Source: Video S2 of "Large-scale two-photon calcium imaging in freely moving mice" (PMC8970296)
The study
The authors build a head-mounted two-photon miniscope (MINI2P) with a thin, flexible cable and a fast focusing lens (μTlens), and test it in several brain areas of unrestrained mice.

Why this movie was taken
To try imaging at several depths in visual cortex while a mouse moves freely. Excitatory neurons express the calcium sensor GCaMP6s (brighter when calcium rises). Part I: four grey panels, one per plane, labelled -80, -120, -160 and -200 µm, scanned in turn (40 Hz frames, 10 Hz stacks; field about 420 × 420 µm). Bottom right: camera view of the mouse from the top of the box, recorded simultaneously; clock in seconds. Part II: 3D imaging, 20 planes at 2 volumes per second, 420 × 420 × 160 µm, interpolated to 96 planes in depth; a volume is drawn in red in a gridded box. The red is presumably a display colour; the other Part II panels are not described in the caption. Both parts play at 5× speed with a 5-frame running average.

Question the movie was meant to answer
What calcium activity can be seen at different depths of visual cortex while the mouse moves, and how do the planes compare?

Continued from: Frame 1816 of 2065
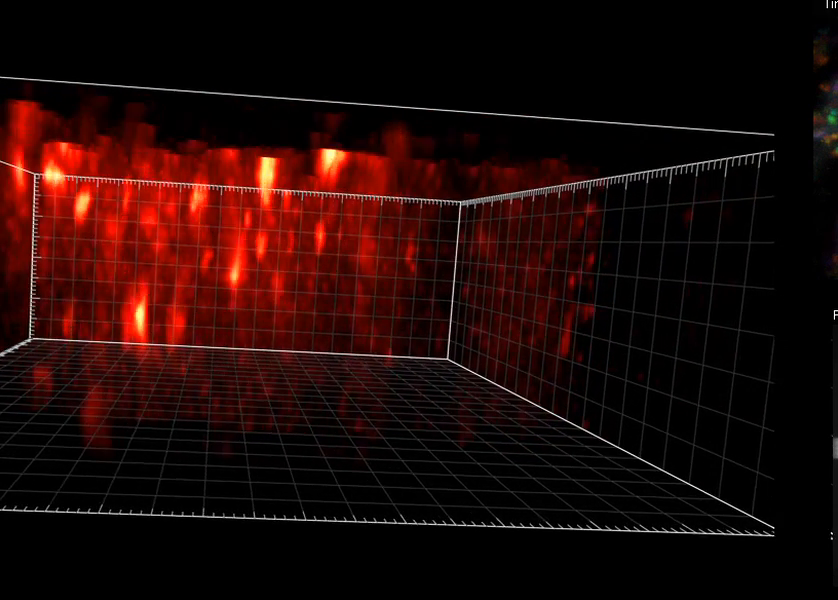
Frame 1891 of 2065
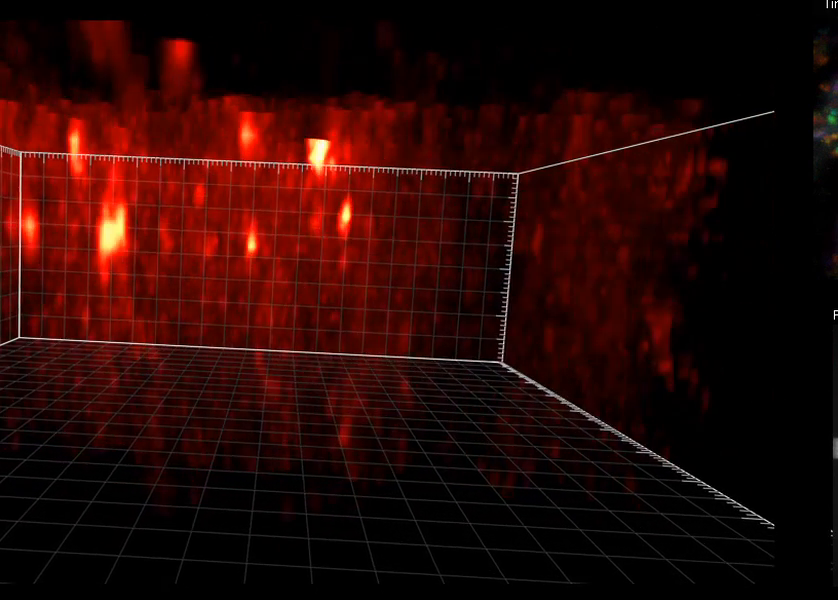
The shared recruitment breaks up within about 4 s, then a new wave sweeps the block and hands over to others, all in about 12 s if playback is still 5×. The deep soma dims and disappears, and most cells near the upper boundary fade, leaving one mid-depth soma as the clearest deeper cell. About 2 s later a soma in about the same deep position is bright again, probably the same neuron starting another burst. Within the next 1-2 s it is stronger still, and two mid-depth neighbours, several other mid-depth cells and two cells at the upper boundary are bright too, the broadest recruitment of this stretch.

The deep soma and one mid-depth neighbour then fade over about 2 s, a rate that fits a finished burst with falling calcium and sensor decay. The other neighbour dips and recovers, then weakens as a broad mid-depth patch and a different upper cell light up. Some input may be shared, but the neighbours' bursts end separately.

One upper cell lies above the longer-lasting neighbour, but it stays bright while that neighbour dips and dims while it recovers, which gives little support for one soma and its dendrite.

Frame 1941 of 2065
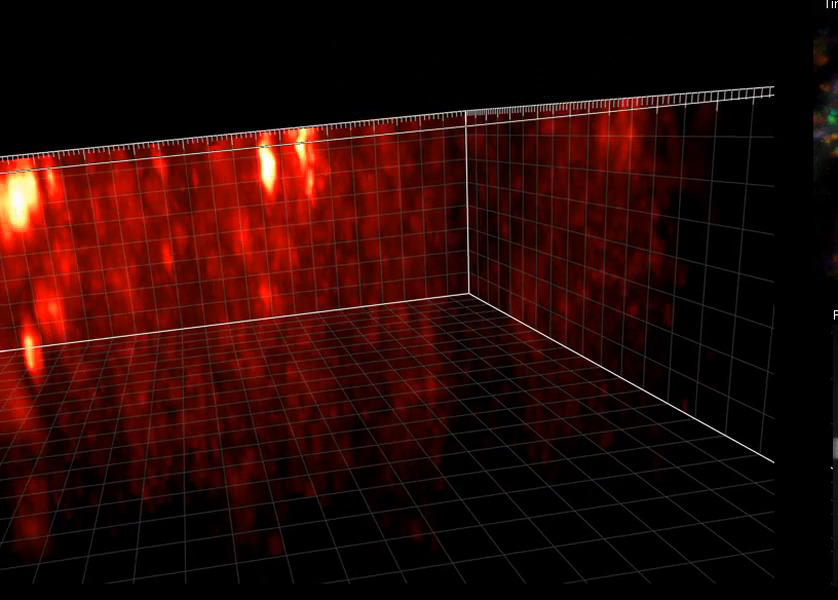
Two neighbouring mid-depth neurons burst together, then the block falls quiet before a new group fires, all in about 8 s if playback is still 5×. The longer-lasting neighbour brightens again first. The other, nearly lost before, recovers over about 3 s, and both then weaken in parallel, so their separate endings earlier do not exclude shared input. The broad mid-depth patch dims while they rise, so this is not a block-wide increase.

Near their peak, a fainter streak rises from the longer-lasting neighbour toward the upper boundary, leaning slightly off the depth axis. It is missing when that neighbour is brightest, appears about 0.7 s later and is gone after another 0.7 s while the neighbour is still bright. A streak in the same place lit up in the previous stretch and stayed on while the neighbour was dim. An overlapping cell with its own timing therefore fits better than this neuron's dendrite.

Almost all bright somata then fade while the diffuse glow persists, as in the previous quiet spell, so bursts probably ended without total signal loss. Within about 1.5 s, strong cells appear near the upper boundary and one near the bottom. The view is turning, so whether these are returning neurons is uncertain.

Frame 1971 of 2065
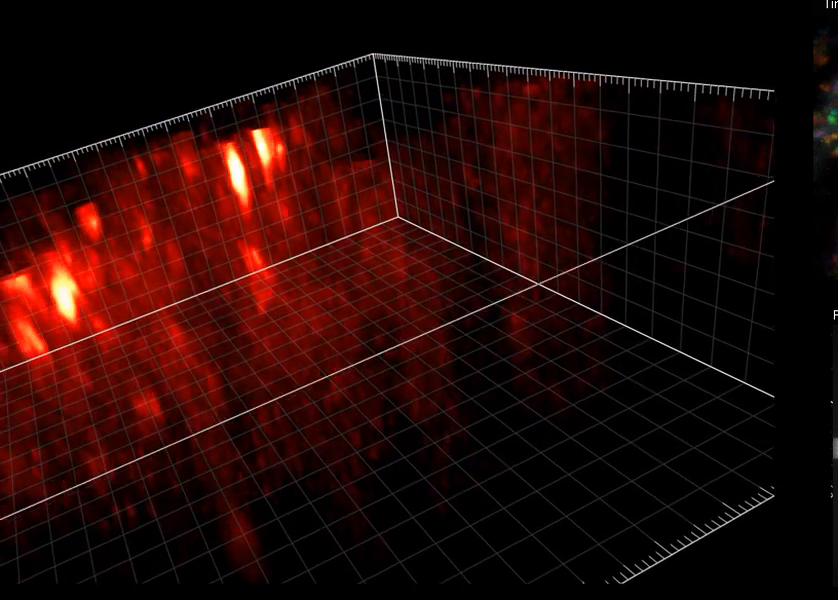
Activity moves from the earlier group of neurons to others over about 5 s (if playback is still 5×), while two adjacent cells near the upper boundary remain the most persistent. This pair dips at about 1.5-2 s, one cell only partly and the other more deeply; the second recovers first, and by 3 s both are strong and stay so, probably through renewed bursts. A partial dip lasting 1-2 s is within reach of falling calcium and sensor decay, but it coincides with loss of the strongest near-side signal, so tissue shift or the turning view may exaggerate it.

Elsewhere, a large deep signal nearer the viewer appears, then weakens over about 3 s, a plausible rate for falling calcium plus sensor decay. Several near-side somata also weaken, but a neighbour flares in the last 1-2 s, so this is not a general decline.

A deeper body beneath the pair brightens about 1 s after they become strong. No continuous process joins them, so separate somata, possibly sharing input, fit better than a soma and its dendrite.

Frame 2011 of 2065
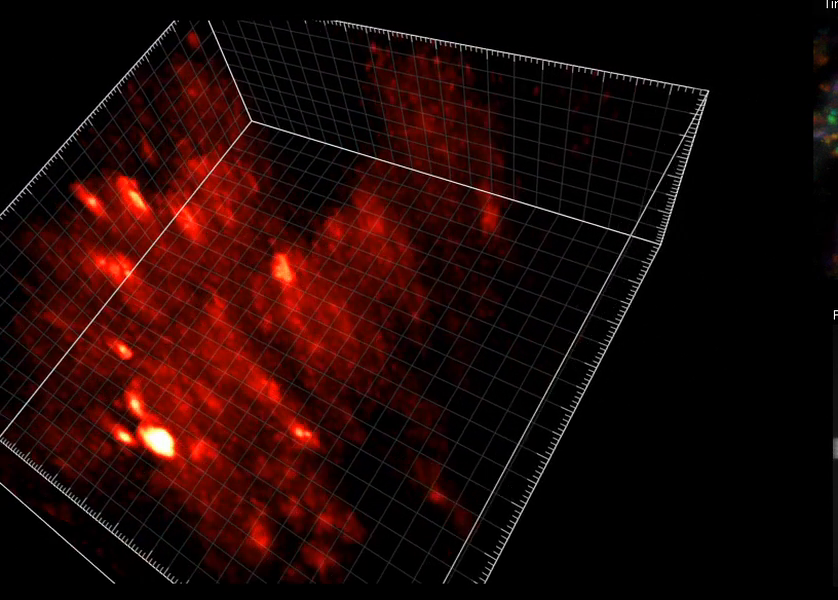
The persistent pair near the upper boundary finally loses activity, and the block thins, recruits widely and thins again over about 7 s, if playback is still 5×. Both cells dim over 1-2 s, as expected when bursts end, while a deeper soma brightens and outlasts them, supporting separate cells. That soma, or one close to it, peaks by about 2 s, then stays traceable and fades over 4-5 s, a slower course that suggests firing tapered off.

At 2-3 s, after a brief thin moment, cells at many positions are bright together: this deeper soma and another close to it, several near the upper boundary, and others nearer the viewer. The diffuse glow rises with them, so this is a shared swing rather than a simple exchange, perhaps driven by common input or arousal, though a focus change could add to it.

An upper cell flares within about 1 s and dims more gradually. Nearer the viewer, a broad patch strengthens over 2-3 s into the brightest body as the rest decline, with smaller ones beside it, probably renewed firing in one or several overlapping somata.

The upper cell's thin tail points away from that boundary, along depth, so axial blur or an underlying cell fits better than an apical dendrite.

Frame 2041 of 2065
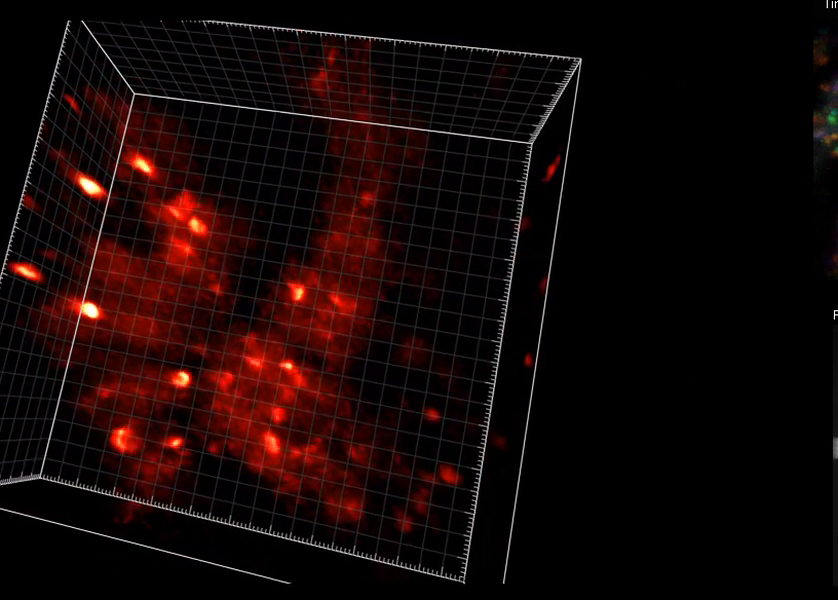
Neurons on both banks of the dark lane fire in overlapping, staggered bursts over about 5 s, if playback is still 5×. The strong near-side cell fades progressively over 2-3 s, as expected when a burst ends and calcium clears. Meanwhile a soma beside the lane brightens within about 1 s, stays strong for about 2 s and then dims, though it is still visible at the end. A cell across the lane joins it slightly later, but fades just as a close neighbour takes over.

That neighbour then dims in the last second, when several smaller bodies appear together, perhaps through shared input or a small focus shift. Two side cells keep brightening, so activity is again being redistributed.

The view now looks more nearly down the depth axis. Many somata appear compact, and one near-side cell looks ring-like, consistent with GCaMP6s kept out of the nucleus. Cells at the side remain streaked along depth, strengthening the case for axial blur over dendrites; no soma-dendrite pair is confirmed.

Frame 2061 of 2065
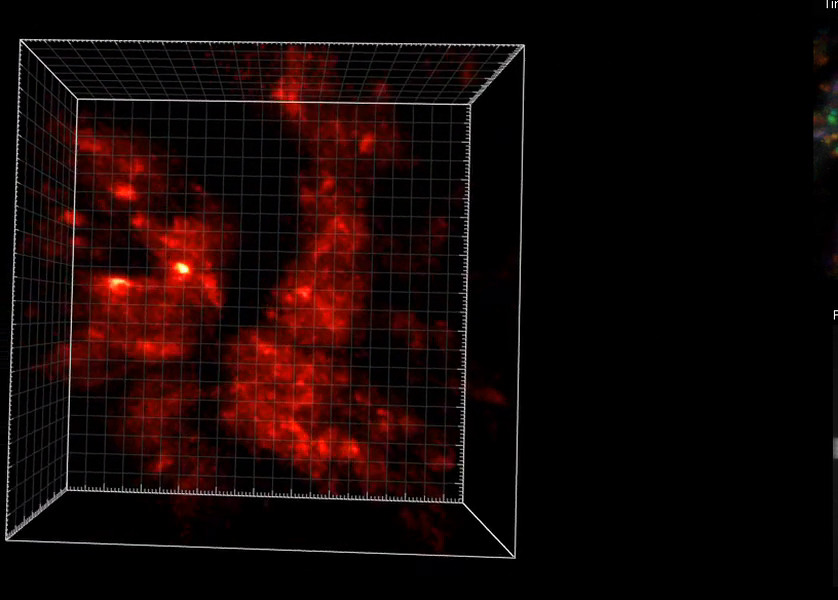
Two local groups of neurons fire in overlapping bursts on opposite banks of the dark lane, then the block enters another quiet spell, all in about 3 s if playback is still 5×. A close pair beside the lane and a row of three neighbours across it brighten within about 0.5-1 s, while the side cells that had been rising fade. The row dims from about 2 s. One of the pair is lost before the other, so shared input may start these bursts without setting when each ends. The ring-like cell brightens briefly and then disappears.

By the end one strong soma remains, itself dimming, with a weaker one newly brighter nearby. The diffuse glow persists, arguing against total signal loss, and probably reflects neuropil and weakly active cells, though the view down the depth axis sums more tissue. The lane stays open in this view, as expected of a vessel and the shadow beneath it. Soma-dendrite pairs remain unconfirmed.

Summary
In visual cortex, excitatory neurons take in calcium when they fire, and GCaMP6s reports this as brightening that fades over about a second or more. From 0.6 to 149.9 s, activity in the four planes was sparse and changed hands. Repeatedly active cells were bright about 7-9% of the time, typically fading to half in about 1.2 s, and many returned: a -120 µm cell was bright at 0.6 s, quiet at 7 s, active at 25-28 s and often afterwards. On top of this, the diffuse glow of all planes swung together, with a jump of about a quarter as several cells lit up at 95.9 s, a trough at 98.6 s and a peak at 127.9 s with many cells at every depth. The vessels held their positions as the mouse moved, so most changes were probably calcium, although small focus shifts may have exaggerated some.

The volume (frames 1176-2061) showed the same staggered bursts at many depths, with wider swings: an abrupt lull and recovery by frame 1556, three waves by frame 1781, and further recruitment near frames 1805, 1861 and 1989. It ended quiet at frame 2061. Shared input or arousal may drive these swings, but that is a guess.

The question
The movie answers this partly. It clearly shows cell-body activity at all four depths while the mouse moves (frames 186-1081), and throughout a block of tissue (frames 1176-2061). Each depth recruits its own changing subset. The deeper planes usually hold more active cells, about 4.5 at a time at -160 and 4.4 at -200 µm against 2.5 at -80 and 2.0 at -120 µm, but each detected cell is active for a similar fraction of time. The deeper planes thus show more active cells rather than busier ones, although expression, contrast and cell density are uncontrolled. Neighbouring planes are not independent samples (point 3). Movement in the box did not predict either the number of active cells or the glow in this one recording, and the mouse is not visible in Part II.

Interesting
1. The same neurons return many times. Bright cells occupy matching positions at 0.6 and 135.2 s at -80, -120 and -160 µm (frames 186 and 991), and repeatedly active ones dim nearly to background between episodes, so high sensor level alone cannot explain them. Confidence is high for recurrence; what drives each cell is unknown. Longer recordings with controlled visual input and gaze tracking would test this.

2. The glow of all four planes rises and falls almost identically (correlation 0.96 or more), by a quarter within 0.7 s at 95.9 s. Neuropil and arousal could do this across layers, but so could laser power changes as the fibre bends. The sharp 4 s lull in the volume before frame 1556 has the same ambiguity. Confidence in the swings is high, in their cause low. A calcium-independent label, laser monitoring and pupil size would decide.

3. More than half of the active cells have a soma-sized partner at the same place in the adjacent plane that follows them, but few do two planes away. The spot above a -120 µm cell follows it in this way and returns after its brief loss at 108.6 s. A long focus or an unsettled lens probably explains most of these pairs and the streaks in the volume, so some cells are counted twice; dendrites may contribute. Measuring the focus in depth, and sparse labelling of traced cells, would separate these.

